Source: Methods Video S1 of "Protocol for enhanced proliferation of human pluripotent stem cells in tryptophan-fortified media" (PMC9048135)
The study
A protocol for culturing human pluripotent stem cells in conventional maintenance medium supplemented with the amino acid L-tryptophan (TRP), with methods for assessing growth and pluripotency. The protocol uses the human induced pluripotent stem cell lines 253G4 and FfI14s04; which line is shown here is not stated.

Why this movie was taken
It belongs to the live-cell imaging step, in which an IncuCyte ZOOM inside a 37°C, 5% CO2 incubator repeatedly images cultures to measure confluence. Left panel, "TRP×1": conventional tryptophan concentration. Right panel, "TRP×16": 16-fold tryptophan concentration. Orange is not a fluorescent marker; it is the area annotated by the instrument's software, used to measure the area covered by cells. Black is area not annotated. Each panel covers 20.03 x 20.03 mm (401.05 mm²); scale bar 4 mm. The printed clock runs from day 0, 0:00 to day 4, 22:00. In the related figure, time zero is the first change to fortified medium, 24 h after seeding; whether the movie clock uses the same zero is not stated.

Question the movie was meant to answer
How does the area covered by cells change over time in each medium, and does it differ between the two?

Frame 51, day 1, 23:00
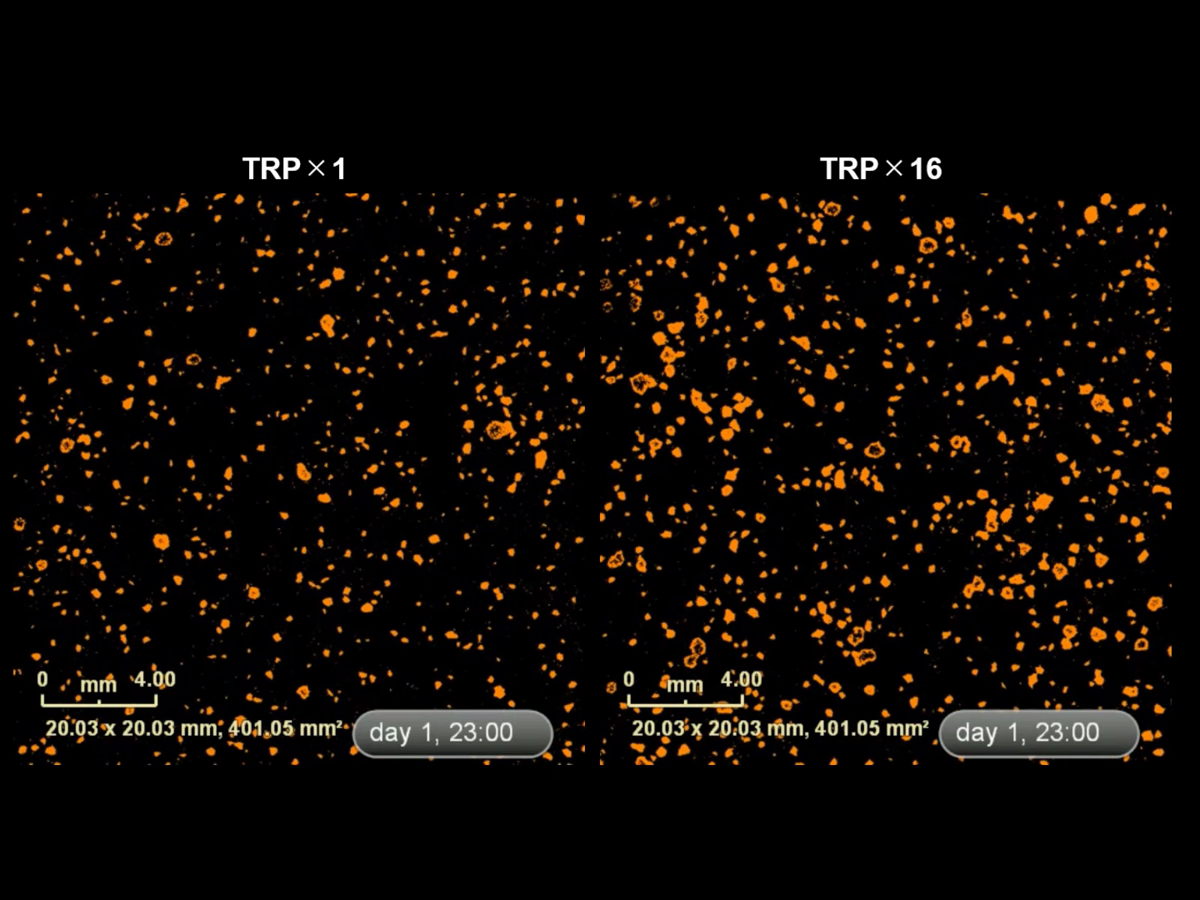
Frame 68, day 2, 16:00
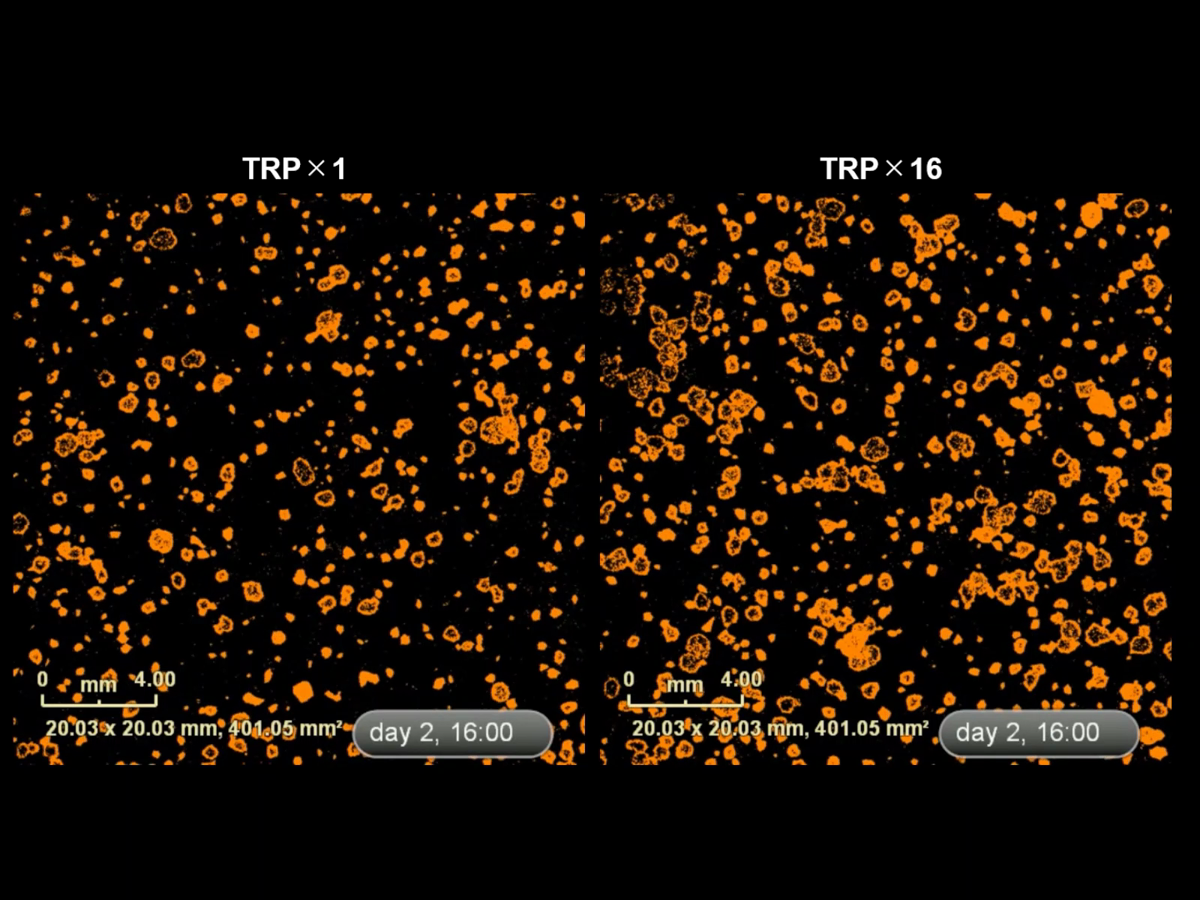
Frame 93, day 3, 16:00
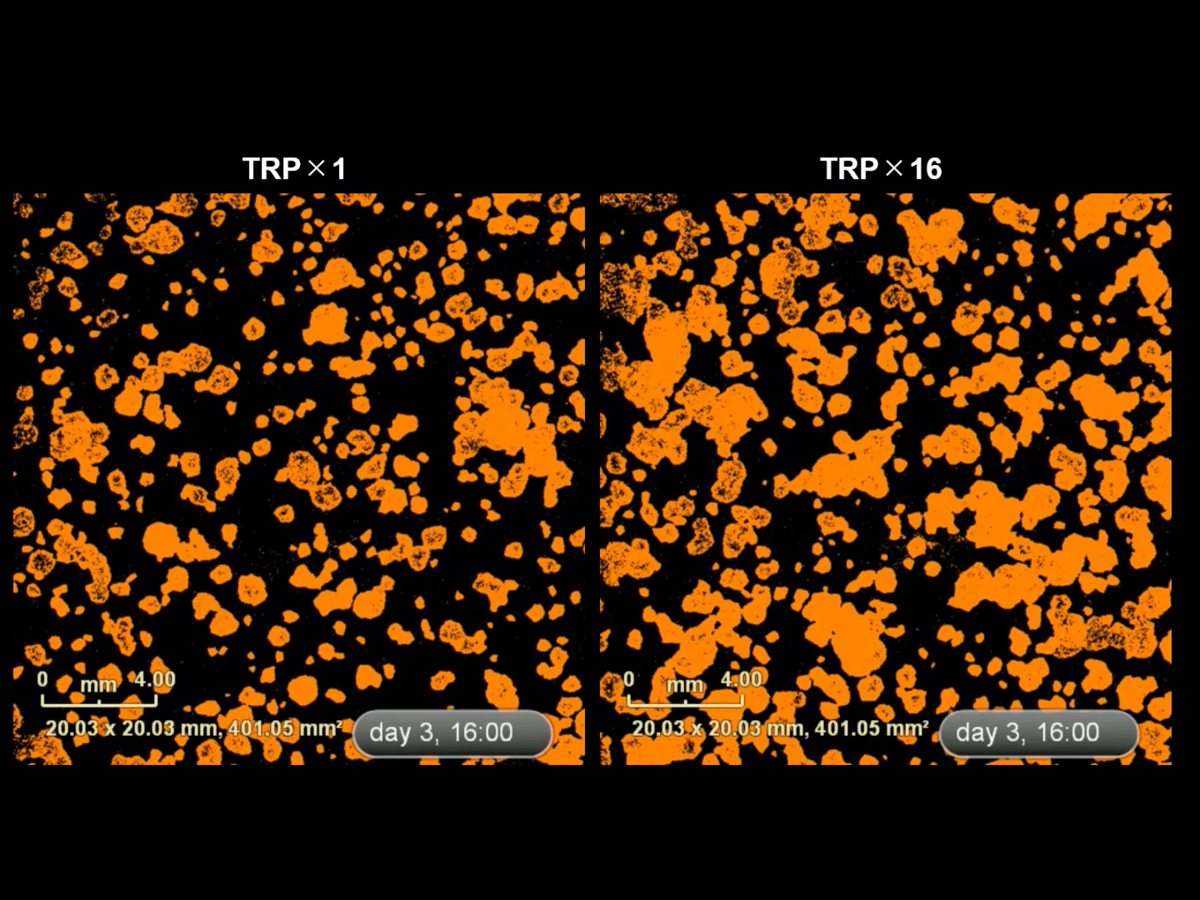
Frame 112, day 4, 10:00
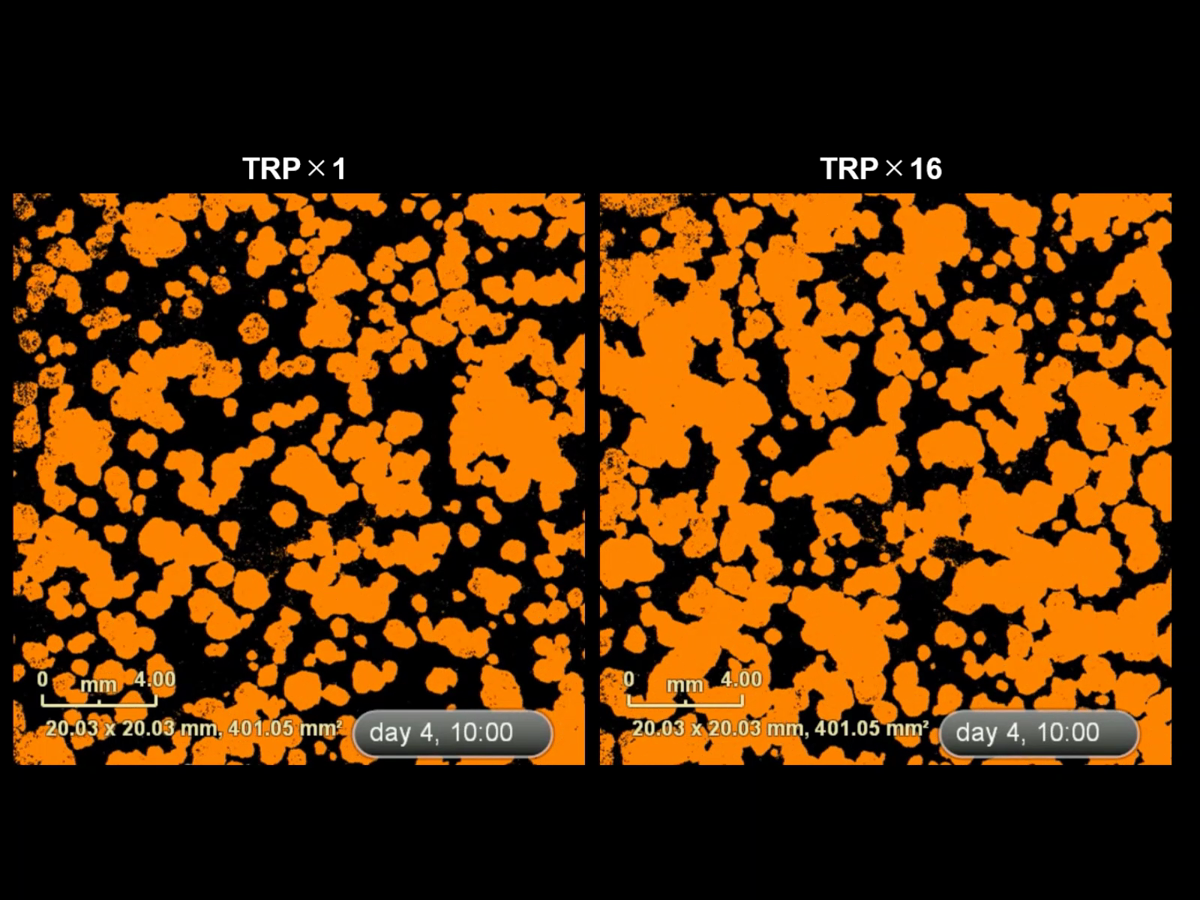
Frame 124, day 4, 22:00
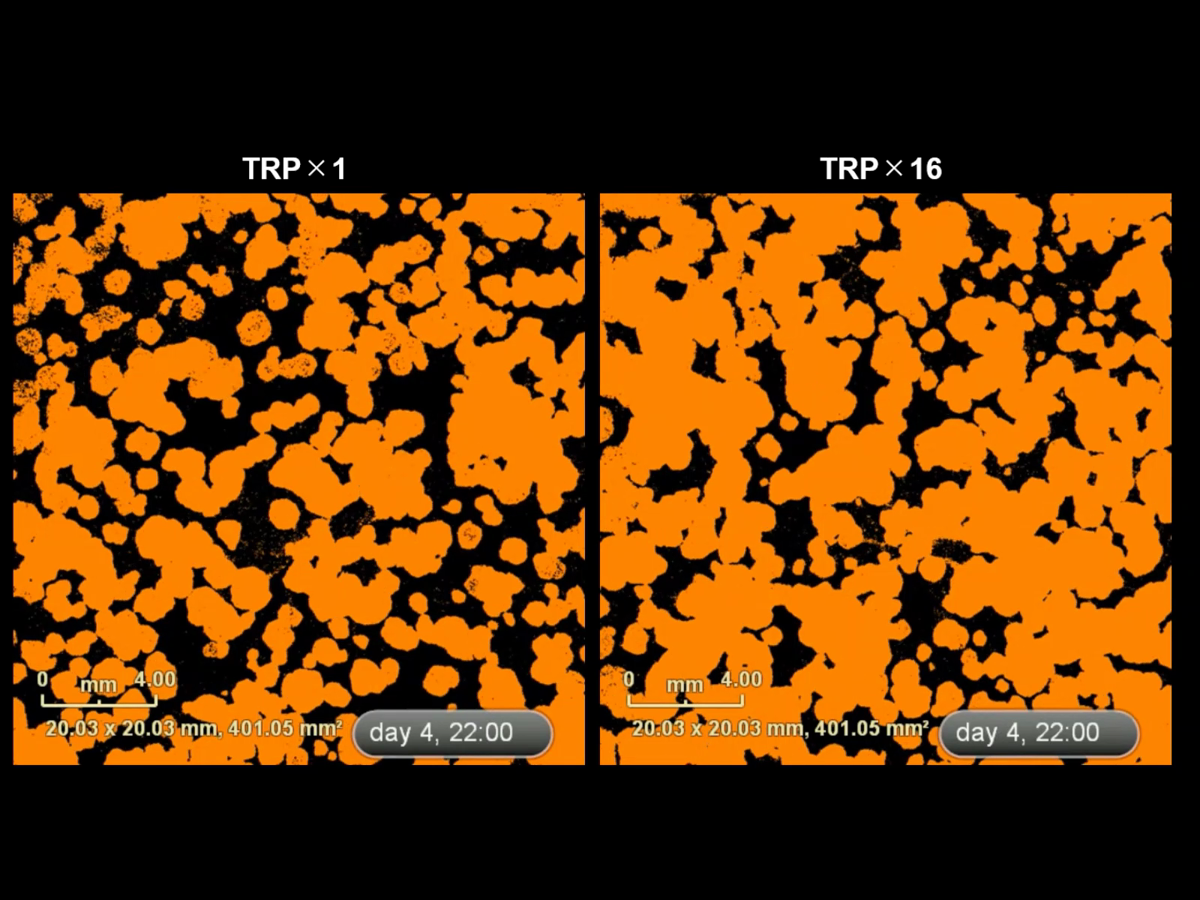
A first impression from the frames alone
Large colonies pass through repeated ring/speckle and solid states, roughly a day apart. Seen: the lower TRP×16 mass is solid early, ring-like or hollow around day 1, 23:00 to day 2, 10:00, solid at day 2, 16:00-22:00, speckled at day 3, 4:00-10:00, then solid again. The upper TRP×16 colony follows a similar order. The TRP×1 mass also reverses more than once, but stays speckled longer, to about day 4, 4:00. Outer margins do not retreat, so cells are probably present throughout. Inference: a roughly daily recurrence suggests a feeding cycle (acidification, osmolarity, medium depth) or a cycle of epithelial thinning and thickening. Against feeding: many smaller colonies are speckled while these are solid, and the medium-change times are not given.

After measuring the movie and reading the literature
Colony masks flip solid-to-speckled; daily rhythm not shown
The software's orange marking of stem-cell colonies does switch between solid and hole-riddled, repeatedly in 24 of the 40 largest colonies measured, but no daily rhythm could be shown, and the likeliest reason (untested, as no raw images exist) is how a phase-contrast program judges smooth, thick or slightly defocused colony centres.

Human pluripotent stem cells grow as colonies that thicken as they spread. Only the instrument's orange mask is visible here, never the cells, and the tests that would settle the cause (raw phase images, focus log, feeding log, colony height) cannot be run. The question is whether large colonies cycle daily between hollow and solid.

The reversals are genuine features of the mask. The lower TRPx16 clump goes solid, ring-like, solid, faintly speckled, solid; the TRPx1 mass also reverses. The upper TRPx16 colony shows mainly one long episode. Of 275 colonies, 168 had one speckled episode, 89 two and 11 three. Repetition is commoner in big colonies: 24 of the 40 largest had at least two, falling to 12 of 40 under a stricter cut-off.

A daily rhythm is not shown. Gaps of 23-24 h make up 18 of 111 in all colonies and 8 of 26 in the largest. One setting favours the reader: 4 of 7 in the largest TRPx1 colonies; a different mask threshold gives 1 of 5. Correlation at 24 h is negative. But scans are six hours apart, the window is 42 h, and an injected daily rhythm was detected in all colonies only at amplitude 0.15. A weak rhythm is therefore not excluded.

The plate moved between 30-35 h and 64-70 h. Medium change then is an inference; the protocol says every other day. After the second move, 43% and 60% of small colonies opened and 3% filled. Large colonies were mixed, some filling and as many or more opening. The strong filling at 70-76 h had no plate move. Handling may have contributed once.

The best account is a detection threshold: smooth centres are missed, dense ones marked, and small optical changes flip those in between. Separate colonies within about 1.6 mm changed together in 6 of 10 well-intervals, not in the other four. Shared focus or shared tissue state would both do this, and the tile-grid test was inconclusive. Published work reports weak interior contrast and sensitivity to focus, and poor suitability of autofocus for thick hESC colonies, but I found no report of this exact reversal.

The source paper neither mentions nor plots it; Figure 3 shows only well-wide confluence, and troubleshooting gives a general segmentation warning. Practical consequence: in TRPx16 at 70 h, holes lower the mask from 0.268 to 0.234 of the field.

Seen: reversals, counts, plate shifts, partial neighbour synchrony. Untested: that cells stay present, thickening, focus, feeding.

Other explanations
1) DAILY FEEDING CYCLE. Needs a feeding log; none exists. For: plate moves at 30-35 and 64-70 h suggest handling (inferred). At 64->70 h small colonies opened in 43% (of 98, TRPx1) and 60% (of 62, TRPx16) against 3% filling in each; the largest TRPx1 colonies give 4 of 7 near-daily gaps at one setting. Against: the two moves are about 35 h apart; protocol changes medium every other day; the strong filling at 70->76 h (large footprints 36% of 25, 52% of 33) has no plate shift; no 24 h excess, with limited power. As a daily driver about 5%; as a one-off handling contribution at 64-70 h about 30%.
2) CYCLE OF EPITHELIAL THINNING AND THICKENING. Needs height data. For: repeated reversals in 24 of 40 largest colonies with advancing margins. Against: no demonstrated period; separate neighbours share flips; some reversals are complete in 6 h. About 7%.
3) LOCAL FOCUS OR TILE PROCESSING ALONE. Needs focus data. For: neighbour synchrony in 6 of 10 well-intervals. Against: does not give the shared one-way hump; no tile grid detected, inconclusive. About 15%.
4) CELL LOSS AND REGROWTH. Needs raw images. Against: interiors refill in 6 h while edges advance. About 2%.
5) VIDEO OR SPLICE ARTEFACT. Frames are held between scans, but reversals persist across separate scans. About 1%.

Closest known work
Nearest: PMC4260842 (opened, passages), local-contrast phase-contrast segmentation including mouse and human ES cells. Same: poor contrast between cell interior and background, small holes filled by the algorithm, any defocus harms segmentation. Differs: other software; no repeated solid/speckled reversal in the passages read. What is left as new is only a count of such reversals in an IncuCyte hiPSC mask.
PMC1854905 (opened, passages): hESC colonies tens of um thick have a large range of equally good focus, autofocus not recommended. No mask reversal.
PMC5036041 (opened, passages): tiled 4x imaging of hiPSC colonies with focus and placement controlled. No reversal in passages read.
PMC7878994 (opened, passages): parent tryptophan study with IncuCyte confluence; its methods supplement was not available.
PMC3218005 (opened, passages): automated stem-cell confluence, recall 0.559, so missed cell area occurs.
PMC10878516, PMC4743914, PMC12709277: search abstracts only.

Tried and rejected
Daily period: not found by residual autocorrelation or gap counts, in all colonies or the largest 20 and 40 per well; injected rhythm shows the autocorrelation test is blind below amplitude about 0.15. Tile grid: folded profile 3.7-3.9 against null 95% 4.5-5.5, injected grid recovered in 3 of 4; inconclusive. A straight-edge seam scan was spoiled by alternating-column resampling in the video and discarded. First registration script failed and was redone. My earlier statement that large and small colonies move in opposite directions at 64->70 h is withdrawn: only some large clumps filled (20% of 10 and 14% of 29), and as many or more large ones opened (20% and 34%).

